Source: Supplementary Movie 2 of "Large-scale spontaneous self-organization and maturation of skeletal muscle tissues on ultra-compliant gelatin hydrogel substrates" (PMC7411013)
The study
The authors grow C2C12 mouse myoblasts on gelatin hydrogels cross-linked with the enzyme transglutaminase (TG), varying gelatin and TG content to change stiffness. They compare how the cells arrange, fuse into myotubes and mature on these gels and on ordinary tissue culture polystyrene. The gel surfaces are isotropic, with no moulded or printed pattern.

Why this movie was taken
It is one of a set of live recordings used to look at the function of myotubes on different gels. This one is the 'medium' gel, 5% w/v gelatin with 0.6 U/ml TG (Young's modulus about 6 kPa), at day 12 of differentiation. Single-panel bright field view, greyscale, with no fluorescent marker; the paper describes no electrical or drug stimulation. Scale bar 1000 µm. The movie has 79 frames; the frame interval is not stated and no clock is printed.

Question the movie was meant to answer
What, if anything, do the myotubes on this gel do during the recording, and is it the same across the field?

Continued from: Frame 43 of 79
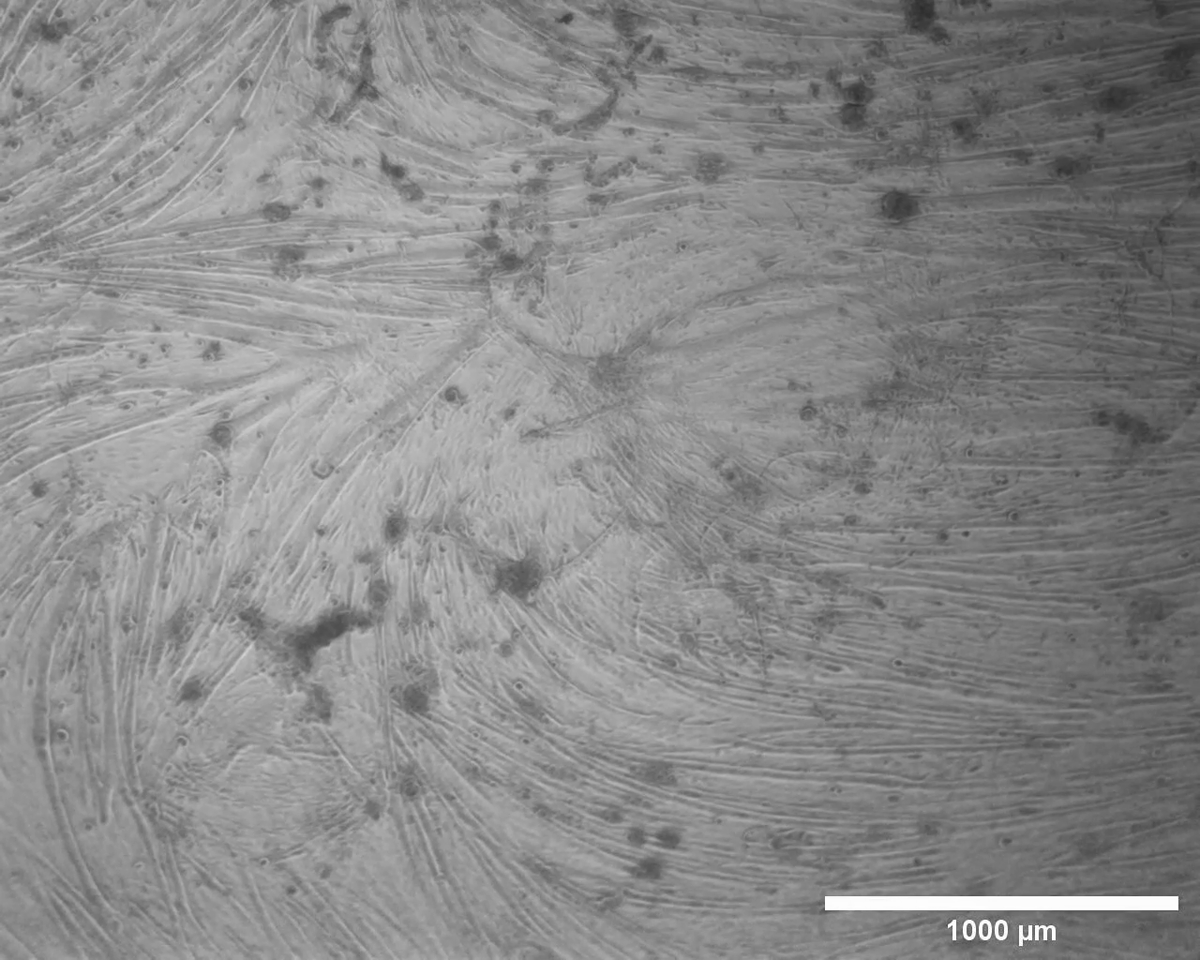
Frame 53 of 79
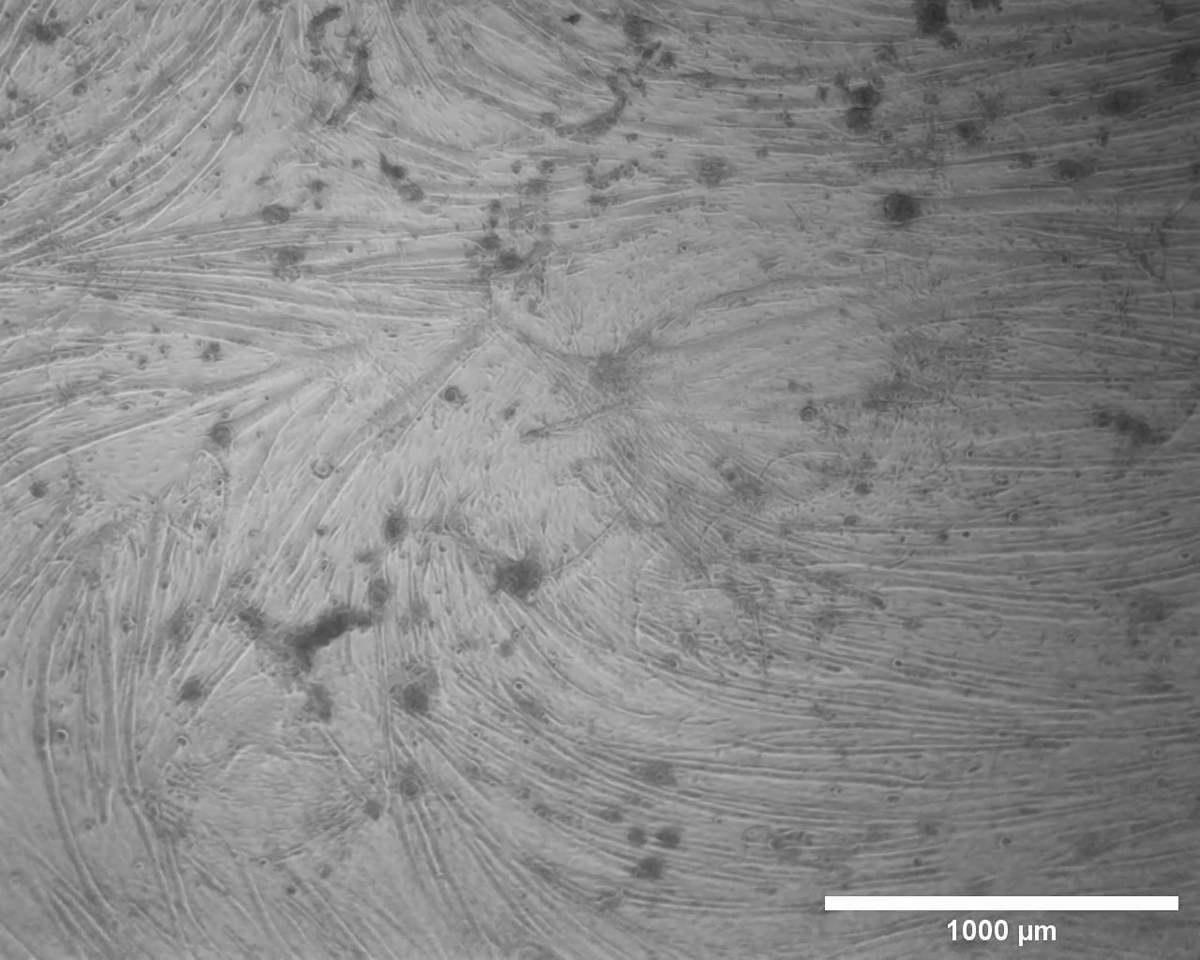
The upper curved myotubes relax, so the movement seen at frame 43 was a brief, reversible twitch. The fan side returns first, by frame 45, while the straight-bundle side holds through frame 44 and is nearly back by frame 46. This cancels the earlier approach, as expected if calcium is pumped back into the sarcoplasmic reticulum and the strained gel and tissue pull the cells out again. The unequal return suggests that the cells pulling on the two sides are not perfectly synchronous. Cells beyond the view could still have contributed.

The far lower myotubes pull once more at frame 47, drawing their clump about 17 µm toward the edge of the view and releasing it by about frame 49. This comes eleven frames after frame 36, the same spacing as before, which strengthens the case for a steady pacemaker there. The lower curved bundles follow only by dragging, about 6–10 µm, and show no large twitch of their own this time, so a far pull does not always set them off.

The knot stays within a few micrometres throughout, so the central group neither joined the upper twitch nor fired afterwards, and has now been quiet for about 27 frames.

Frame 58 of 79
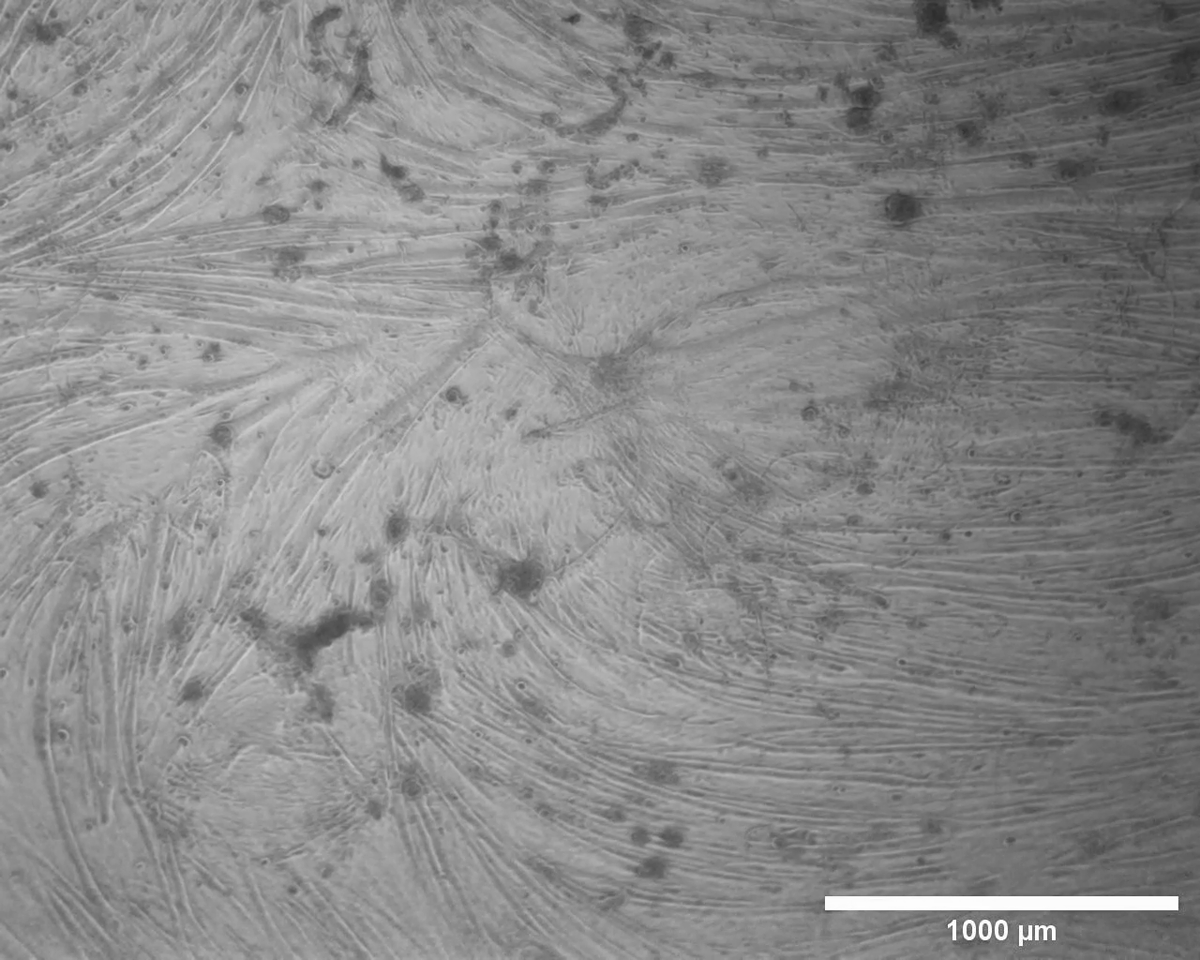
The myotubes rest until frame 57, and the far lower group then fires on time. By frame 58 the clump at the far lower side of the straight domain has shifted about 16 µm toward the edge of the view, clumps on the lower bundles roughly 5–10 µm the same way, and the large clump below the knot about 6 µm. The knot and the fan move 4 µm or less, and the displacement fades steadily away from that edge, which argues against drift of the whole dish.

The place, direction and size match the pulls at frames 25, 36 and 47, and the spacing is again eleven frames. Such regularity without any described stimulus suggests myotubes that depolarise rhythmically by themselves, with calcium released and taken up in each beat. An outside disturbance with the same rhythm is less likely, because it should move the whole field and not one side. No markers approach from the opposite direction, so the shortening cells probably lie at or beyond the edge of the view, with the lower bundles passively dragged. The central group shows no clear twitch, after about 30 frames of rest.

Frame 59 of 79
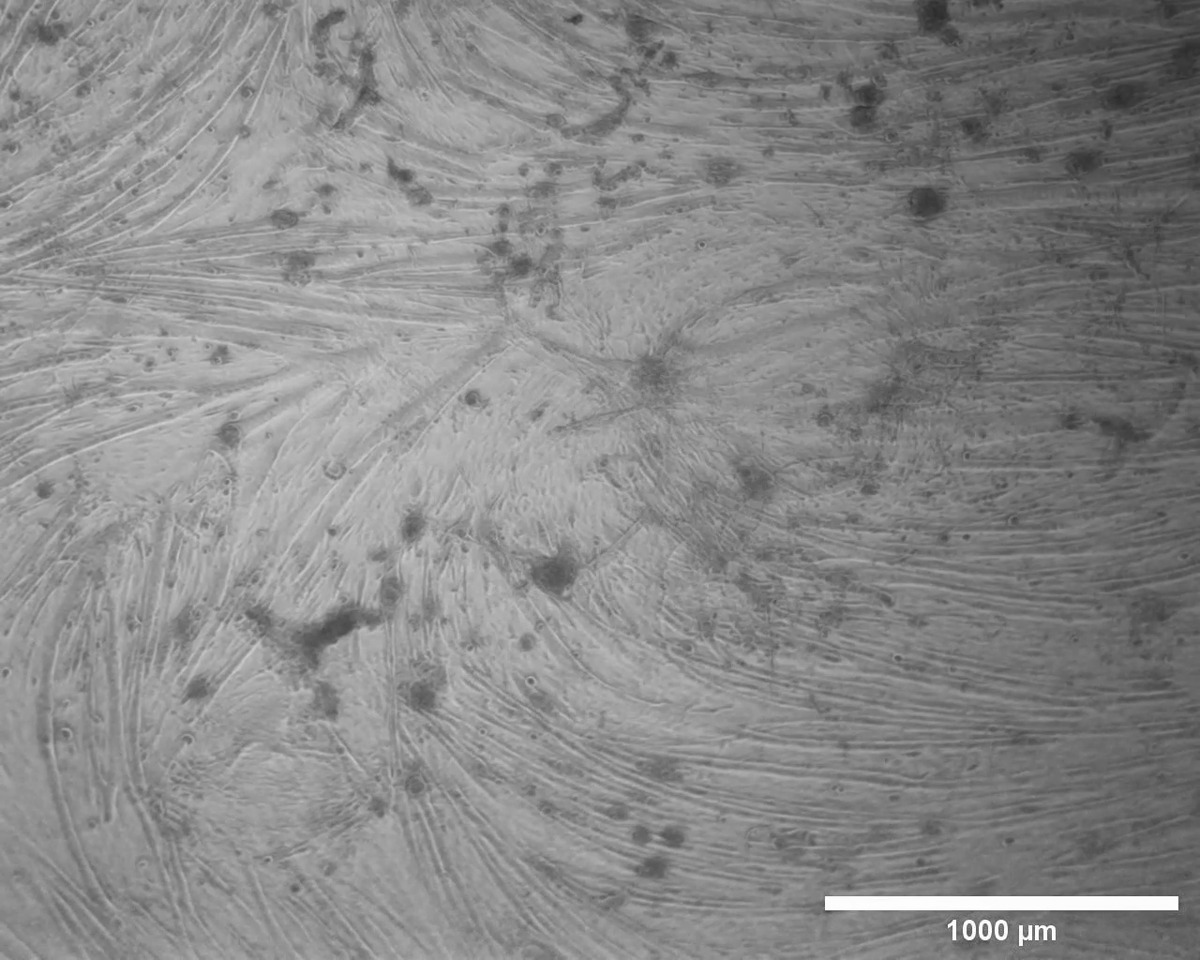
The central myotubes contract again, their third contraction in the movie, after about 30 frames of rest. In one step the knot is pulled roughly 110 µm toward the straight-bundle side and the large clump below it about 90 µm, while at the far end of the straight domain a clump moves inward by nearly 50 µm. Markers midway hardly shift, so the stretch between shortens by roughly a tenth from both ends.

The site, direction and size match the first two opening pulls, so probably much the same cells fire together in a nearly all-or-none way, with calcium stores and excitability recovered during the rest. Timing is therefore what varies, not strength. Fan markers follow by about 20–30 µm, and the far lower bundles move little, as expected from dragging.

The far lower pull at frame 58 came just before this twitch, while the knot had moved only about 4 µm, and that pull is already being released. Its stretch or excitation could have triggered the centre, but the pulls at frames 25, 36 and 47 were not followed by a central twitch, so chance is as likely.

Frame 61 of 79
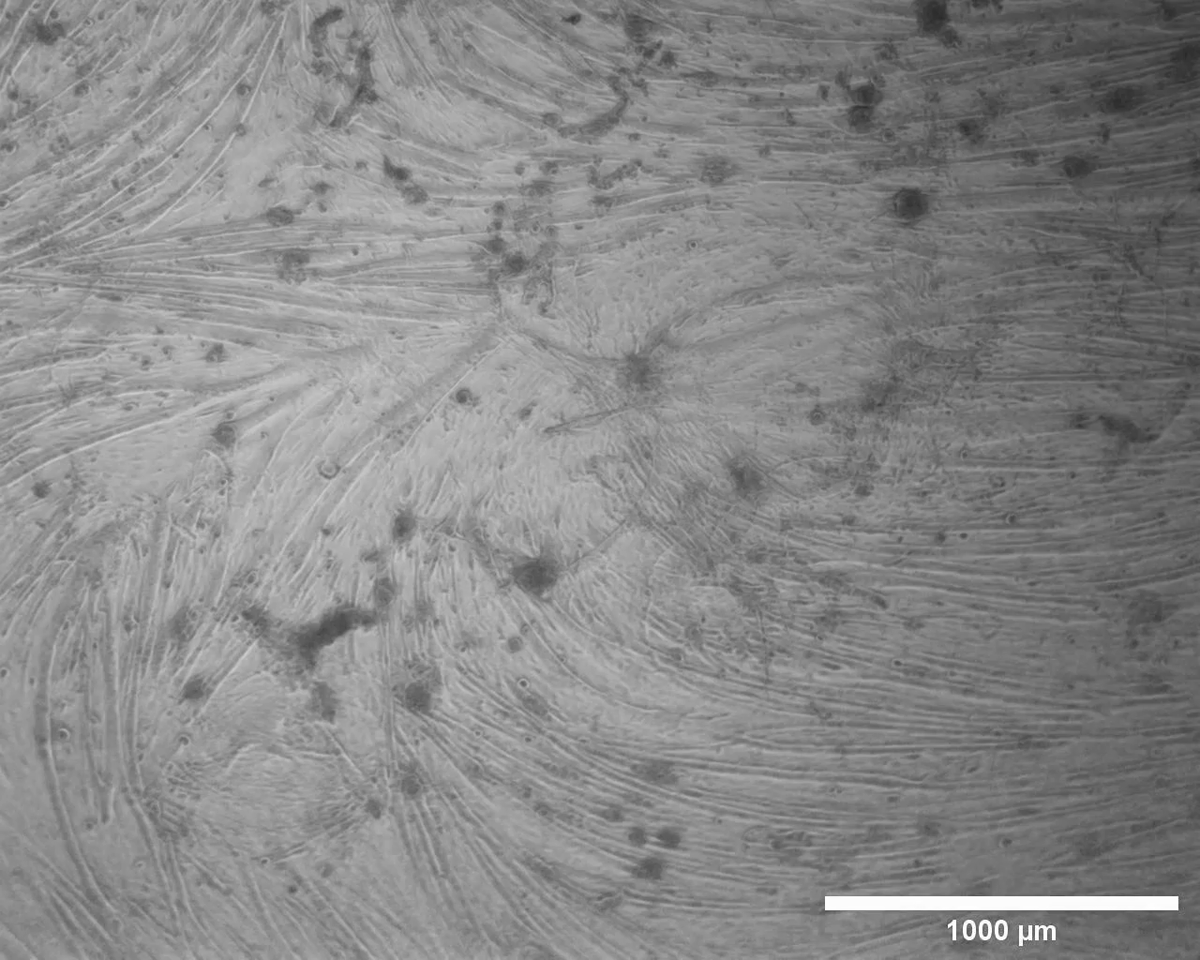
The central myotubes finish their third pull, then begin to relax. In the first step the knot moves about 25 µm further toward the straight-bundle side and the large clump below it perhaps 10 µm. In the next, both return by about 60 µm, and the clump above the straight bundles by about 50 µm. At the far end of that domain, markers first creep inward, then move outward by roughly 25–50 µm, so the shortened stretch lengthens from both ends.

The knot's peak excursion, very roughly 135 µm, and its fast pull, slow finish and reversal nearly repeat the earlier twitches. The long rest therefore did not noticeably change the strength or time course, suggesting that similar cells are recruited and that calcium release and reuptake are reproducible. Stretched gel and tissue probably assist the return. A little over half the shortening remains. Markers in the fan and lower bundles ease back mostly 10–20 µm, fading away from the centre, as expected from dragging.

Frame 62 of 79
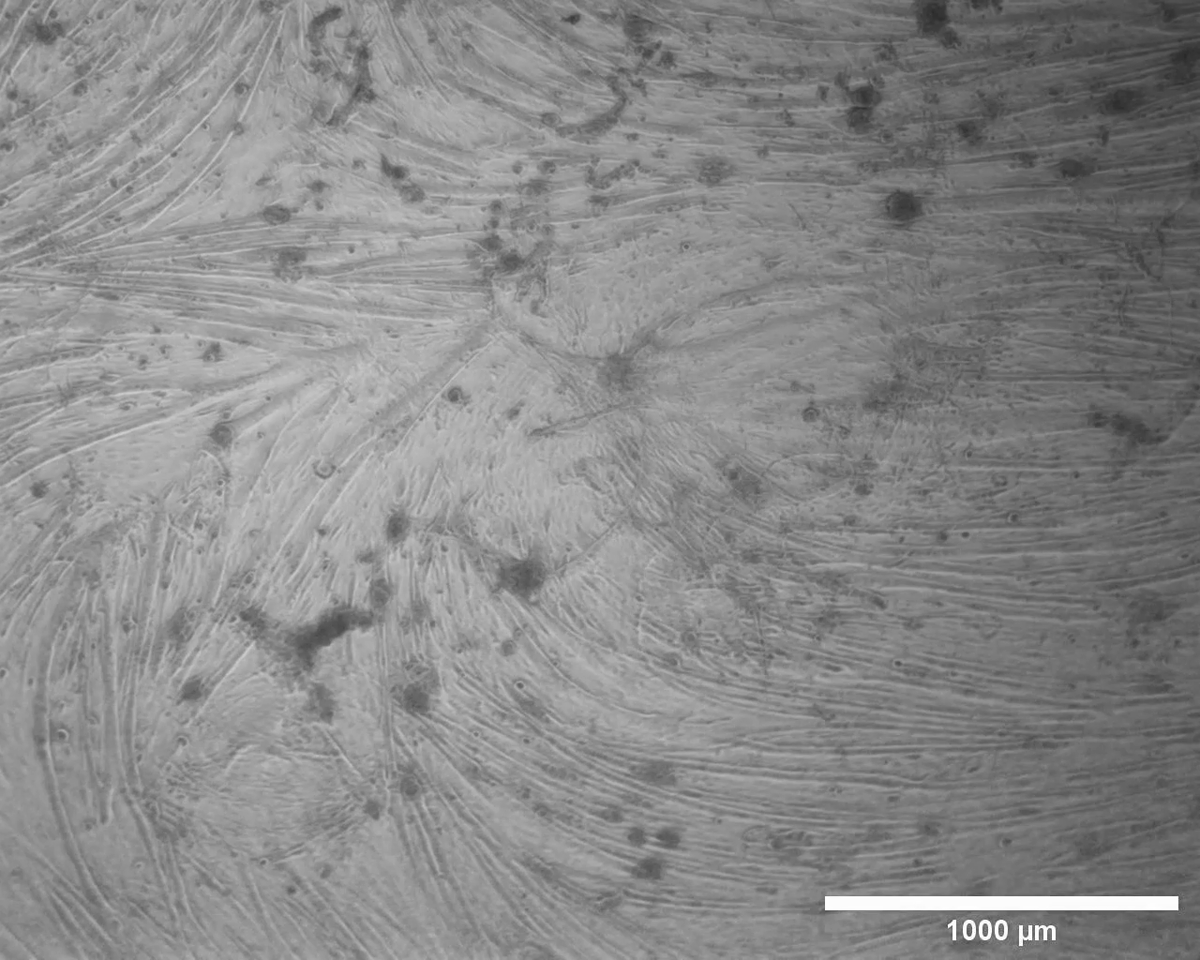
The central myotubes keep relaxing, and most of their third shortening is now undone. The knot returns about another 60 µm, leaving very roughly 15 µm of its 135 µm excursion. The large clump below it returns about 35–40 µm, slower than its previous 60 µm, and is nearly back. Markers at the far end of the straight domain shift perhaps 10–40 µm outward while those midway hardly move, so the stretch still lengthens from both ends.

Two steps of relaxation again recover almost everything, as in both earlier twitches, so calcium reuptake, cross-bridge detachment and elastic return probably run at a similar pace whether the group has just fired or has rested for long. The clump slows before the knot does, perhaps because the tissue around it is pulled less and settles sooner.

Fan markers near the centre ease back about 10–25 µm, fading outward, and the lower bundles move only a few micrometres, as expected from dragging. No other group is clearly contracting.

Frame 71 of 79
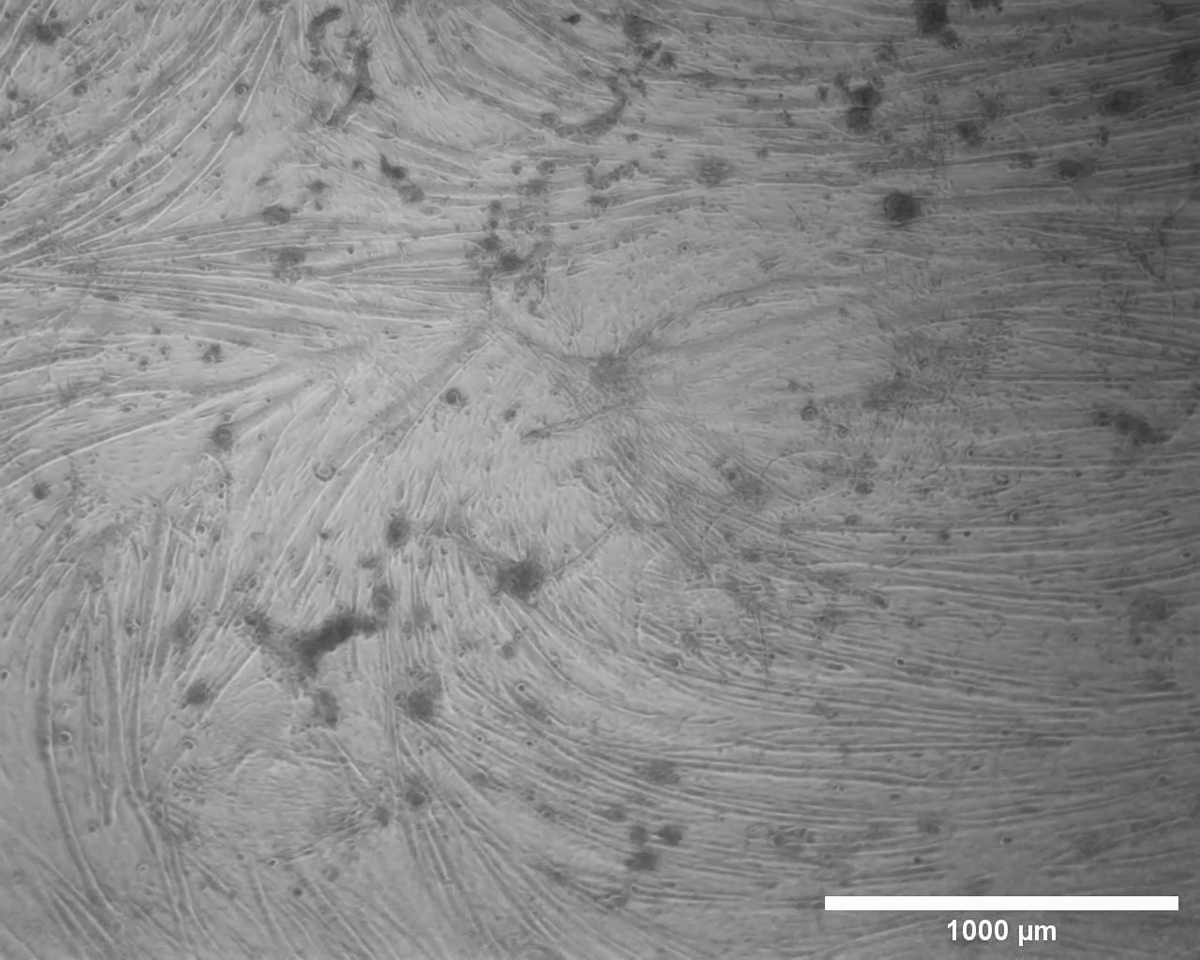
The central myotubes finish relaxing from their third twitch, and later the far lower myotubes and then the lower curved bundles contract on their own. By about frame 63 the knot has returned another 15 µm and then stays put, so few central cross-bridges probably remain attached. The culture rests until frame 68. At frames 69–70 the far lower clump is drawn about 12–16 µm toward the edge of the view, again eleven frames after the last pull.

By frame 71 that pull is fading, and a cell clump on the lower curved bundle has moved about 30 µm down its length, while one further along the curve moves roughly 25–30 µm the opposite way, closing their gap by about 6%. Two clumps beside the second one hardly follow, suggesting that only some neighbouring myotubes shorten. Tissue above shifts 15–20 µm, fading toward the centre, as expected from dragging.

This is the third twitch of the lower bundles and nearly repeats those at frames 18 and 38, so a similar set of cells probably fires each time. As at frame 38, it begins one or two frames after a far lower pull, which hints that one can set off the other, although other far pulls passed without it. The knot shows no matching pull, again supporting separate pacing. Relaxation is not yet visible.

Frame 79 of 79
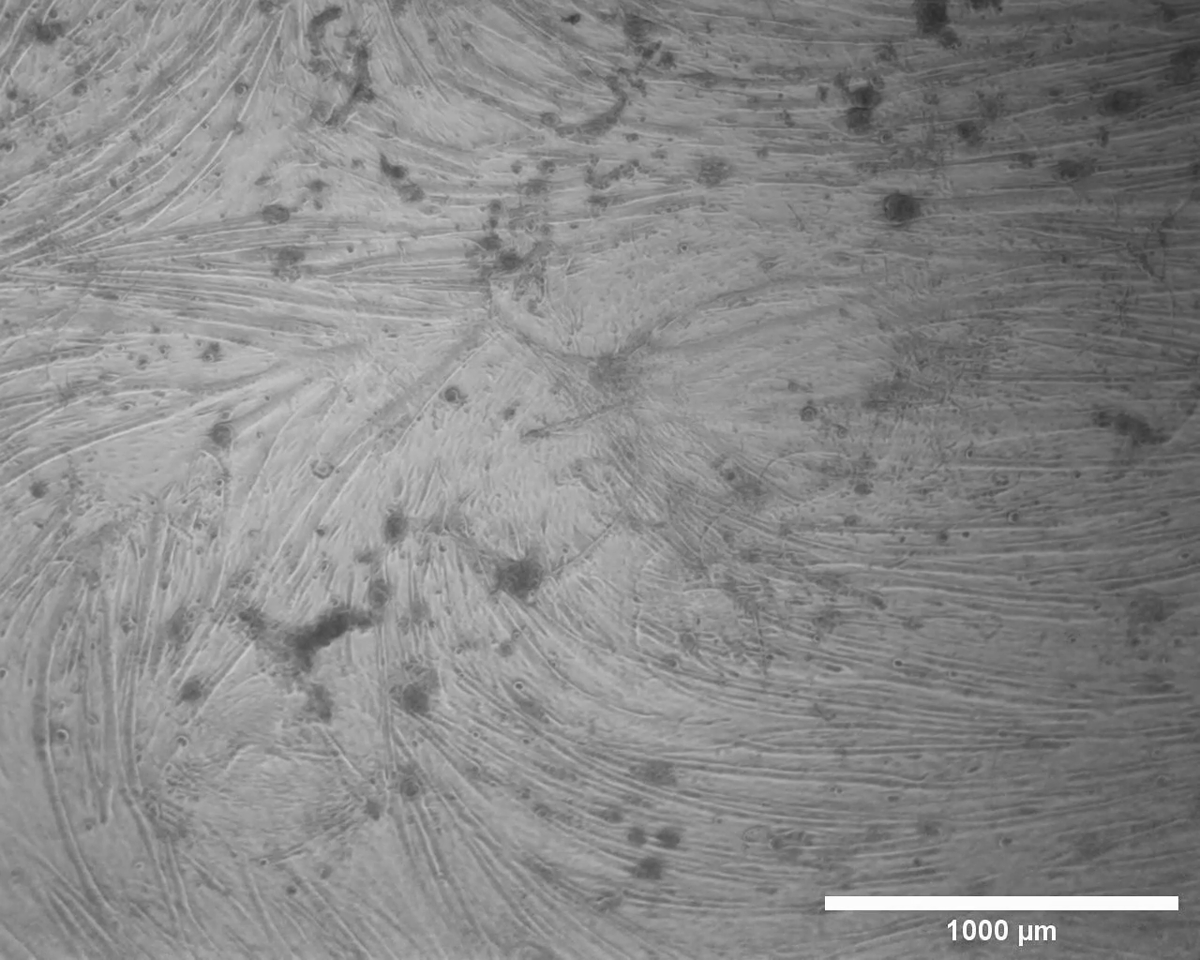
The lower curved myotubes relax, which completes a reversible twitch of their own. They ease only slightly by frame 72, and most of the return comes in the next step. By frame 74, the cell clump on the lower bundle has returned about 30 µm up its length, while the one further along the curve moves back by about the amount it had been pulled, so the gap reopens. Calcium has probably been pumped back into the sarcoplasmic reticulum, and the strained gel and neighbouring tissue help re-extend the cells. The two clumps beside the second one again barely move, consistent with only some neighbouring myotubes being active.

The knot stays within a few micrometres, and the whole culture rests from about frame 75 to the end. The far lower group is quiet too, as expected if its next pull is due about eleven frames after frame 69, just after the recording stops. Without any described stimulus, these myotubes therefore contract spontaneously and reversibly, in central, upper, lower and far lower groups. The far lower group keeps a regular beat, while the lower and central groups fire at uneven intervals and the upper one is seen to fire only once. What paces each group cannot be seen here.

